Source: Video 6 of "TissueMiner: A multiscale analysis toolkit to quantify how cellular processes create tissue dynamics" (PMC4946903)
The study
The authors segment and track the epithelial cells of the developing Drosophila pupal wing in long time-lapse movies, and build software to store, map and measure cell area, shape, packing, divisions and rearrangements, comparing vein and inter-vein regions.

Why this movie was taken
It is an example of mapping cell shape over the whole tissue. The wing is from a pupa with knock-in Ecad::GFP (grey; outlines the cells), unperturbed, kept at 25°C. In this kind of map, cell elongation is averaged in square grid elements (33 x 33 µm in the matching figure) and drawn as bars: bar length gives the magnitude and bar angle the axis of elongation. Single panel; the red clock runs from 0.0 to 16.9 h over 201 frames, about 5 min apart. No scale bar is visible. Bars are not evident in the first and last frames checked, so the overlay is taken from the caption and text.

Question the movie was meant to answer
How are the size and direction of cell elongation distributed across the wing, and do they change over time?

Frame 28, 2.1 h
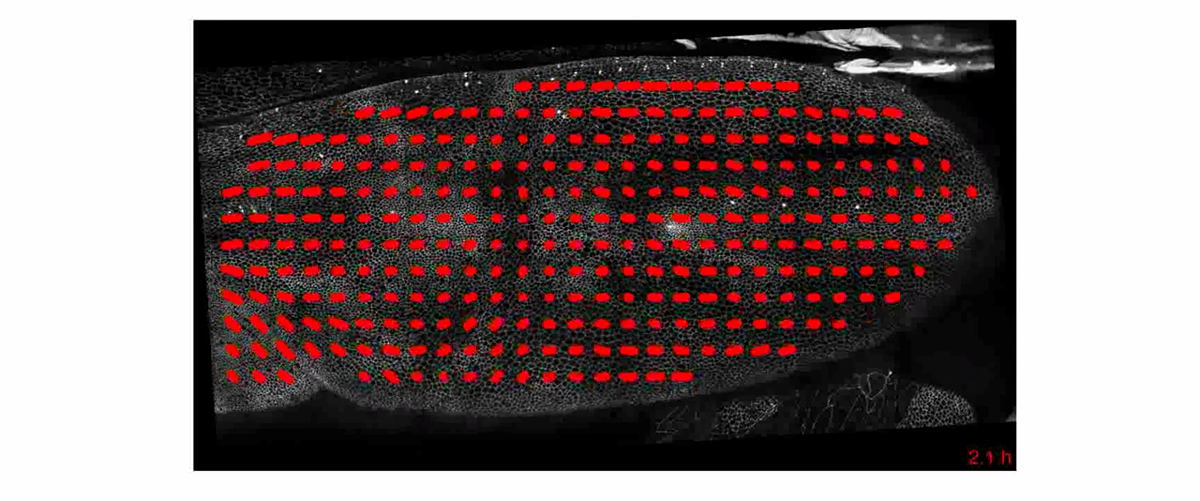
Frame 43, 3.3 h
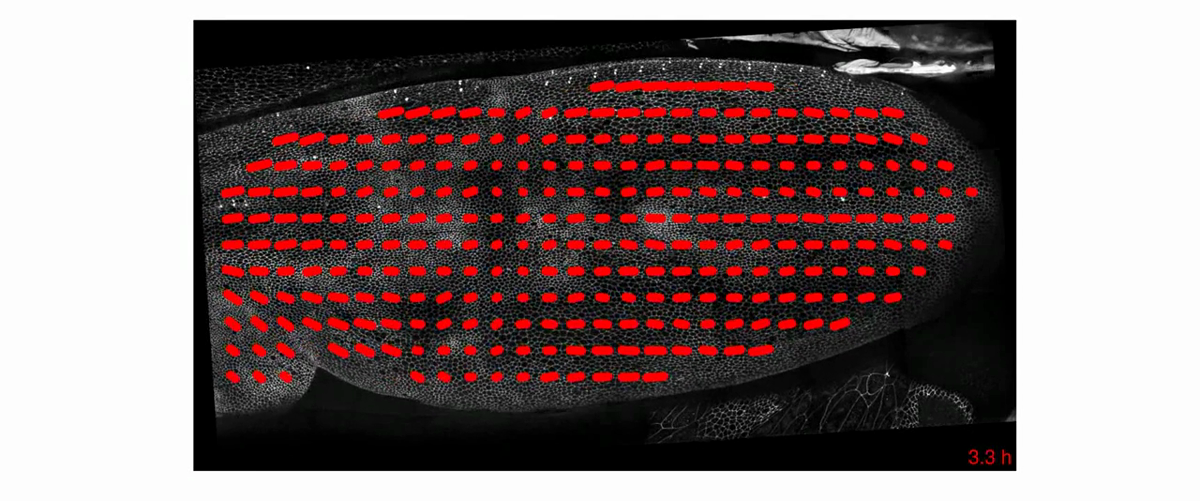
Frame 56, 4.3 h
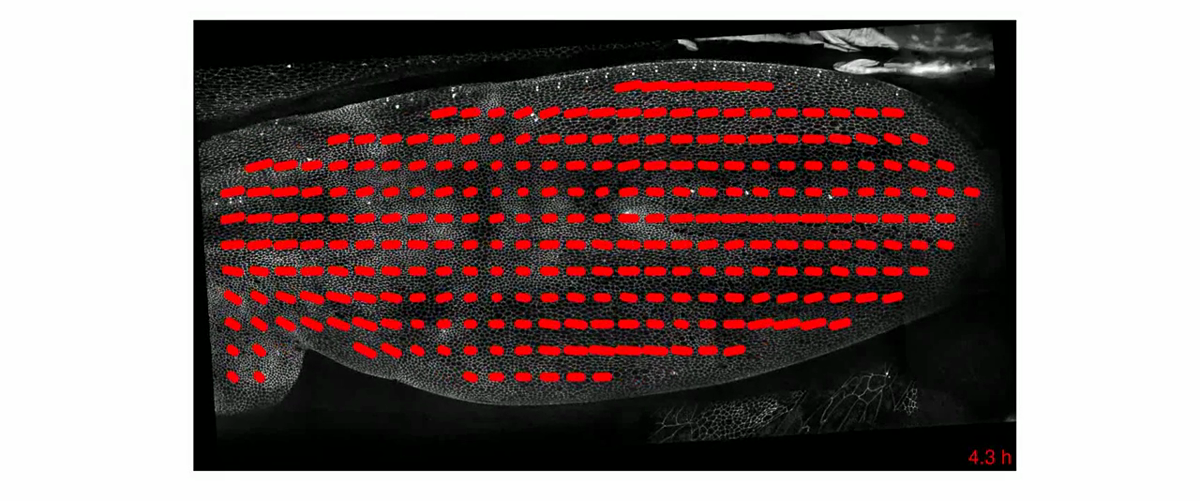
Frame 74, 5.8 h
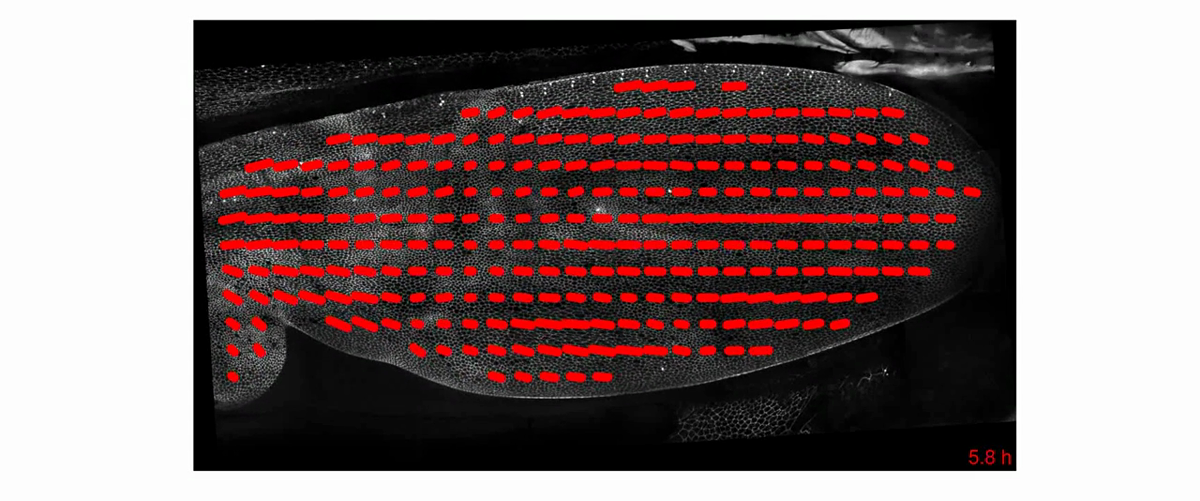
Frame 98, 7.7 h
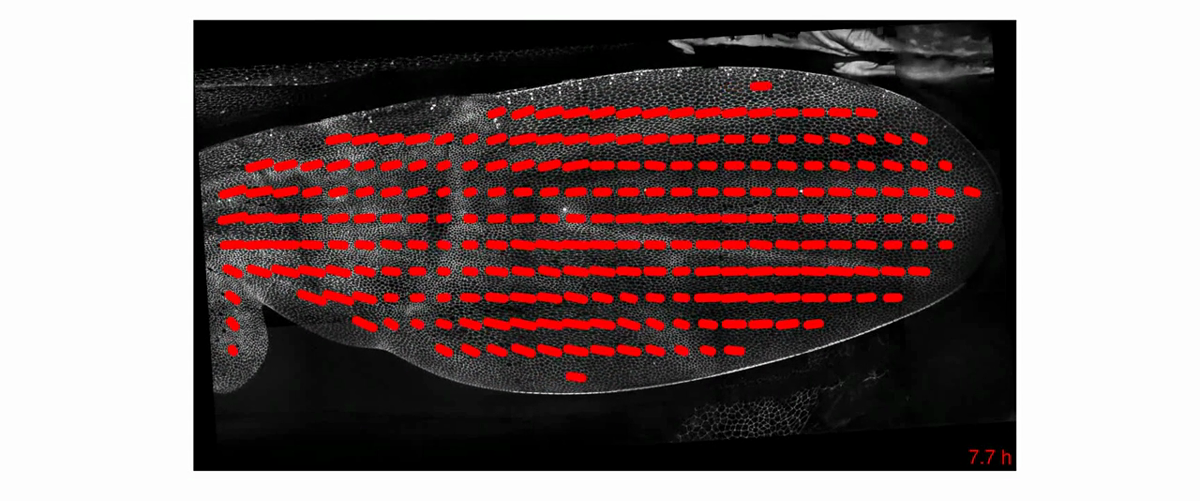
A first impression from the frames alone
Extension starts distally and reaches the proximal blade hours later. Seen (note measurements): the outer sensillum gap grows from about 2 h, the inner gap holds until after 3.3 h, and the segment nearest the crossvein patch first shortens and later widens. The distal segment gains most overall. Cell elongation also peaks first at the tip and last beside the hinge. Inference: a hinge pulling on a uniform sheet would not obviously produce extension that begins far from the puller. Distal tissue may be softer, or early exchange or active contraction may offset extension proximally.

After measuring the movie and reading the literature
Pupal wing stretches first at its tip
In one filmed fly pupal wing the blade lengthens first near the tip and only hours later nearer the base; the order is clear, its cause was not tested, and a distal-first, proximal-later order has already been reported.

No cause was tested by perturbation: there is no hinge severing, stiffness measurement or second wing here. What follows concerns one wing.

The first reader saw that the blade lengthens first near its tip and later near the hinge. That is real in this wing. I removed the bars by merging the movie with Video 2, the same recording, and followed three L3 sensilla and the anterior-crossvein sensillum. All four segments reach half-extension in order from tip to base: 3.5, 3.9, 6.7 and 7.4 h, although the outer two are nearly simultaneous. The outer gap starts at about 0.5-1 h, earlier than the reader thought. The inner gap holds until after 3.3 h. The gap beside the crossvein sensillum shrinks from 80 to 68 px, then widens to 100 px; its track is interpolated for 18 frames near 4-5 h.

The authors' tracked stripes and optical flow show the same order, the flow clearly in two of four rows along the wing. Cell elongation peaks near 6 h distally, 7 h mid-blade and 9-12 h in the tissue beside the hinge, but at 6-7 h in the hinge itself.

The reader's mechanical inference is only partly supported. A sheet held at its tip and pulled at its base carries force throughout, so extension far from the puller is not a paradox (inference). The puzzle is the proximal delay. I first favoured early active AP rearrangement offsetting extension proximally. A check went partly against it: at 2-4 h rearrangement bars are as AP-oriented distally (5 of 63 PD at x 820-880) as nearer the crossvein sensillum (9 of 42 PD). Published maps at 17 hAPF agree. In favour, the later switch to PD rearrangement reaches the proximal blade last, but this may be consequence rather than cause. I now put active offset at about 35%. Geometry, softer distal tissue and early molting shear stay open, and projection may affect the crossvein segment.

The source paper shows the pattern at one time: Figure 5D, at 18.4 hAPF, has strong PD shear distal to the crossvein sensillum and short or AP bars proximal to it. I found no timing statement in the parts read. The literature has it. Etournay 2015 says shear fades 'beginning distally and proceeding proximally'. Piscitello-Gomez 2023 says distal regions 'shear more at early times, whereas proximal regions start deforming later', crediting Merkel 2017, and plots hinge and four blade regions in four wild-type wings. The finding is sound but already known; at most the brief early shortening near the crossvein sensillum is left over.

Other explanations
1. Geometry and attachment (narrower distal blade, more stress for the same force; marginal matrix shielding the middle): fits distal start; early proximal shortening not explained by itself; untested; about 25%.
2. Softer distal tissue: no stiffness measured; T1 bars at 2-4 h, equally AP along the blade, neither favour nor exclude it; about 20%.
3. Early molting-related shear: Etournay 2015 reports short-lived PD shear until 18 hAPF even with the hinge severed; 0 h here is 15 hAPF, so distal extension at 0.5-3 h may not need the hinge. Untested; about 15%.
4. Tilt, unfolding or focus: ACV is bright and blurred early and its projected area falls, so part of ACV-S1 shortening may be projection. Not directly tested (no z data). It does not readily explain S1-S2 versus S2-S3, which look flat and sharp; under 10% for the whole pattern.
5. Tracking, drift or splice artefact: gaps are relative, no frame difference stands out as a splice, three measurements agree; under 3%.

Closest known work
Nearest: PMC10843330 (Piscitello-Gomez 2023, opened in passages). It states 'distal regions of the wing blade shear more at early times, whereas proximal regions start deforming later (Merkel et al., 2017)' and plots hinge and four PD blade subregions, with elongation and rearrangement parts, for 4 wild-type wings and PCP mutants. Same phenomenon; theirs is pure shear in regions, ours gaps between sensilla. The figure could not be viewed. Merkel 2017 was searched for and not found, so it is known only through that sentence. What is left as new: at most the early PD shortening near ACV.
PMC4574473 (Etournay 2015, opened in passages): 'Shear decreases over time, beginning distally and proceeding proximally'; severing and dumpy data. Same ending order; onset order not stated in passages read.
PMC11806038 (Tan 2025, opened in passages): more elongated cells and more myosin polarity proximally at 24 hAPF; fits a later proximal peak.
PMC7617321 (opened in passages): Ft-Ds drives AP divisions and T1s at 16-18 hAPF, in distal wing; so early AP activity is not proximal only.
PMC4811803 (Guirao 2015): seen in search, not opened.

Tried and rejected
Early AP T1s confined to proximal blade as the reason for the delay: tested and rejected, they are as strong distally. Bars alone: rejected as sole evidence (fixed columns, merging). Video 5 colour decoding: abandoned, legend crop missed; used by eye only. First strain script failed, rerun as a check. Tilt as full cause: unlikely for S1-S3, open for ACV-S1. Drift and splicing: rejected. Replicates: none available.

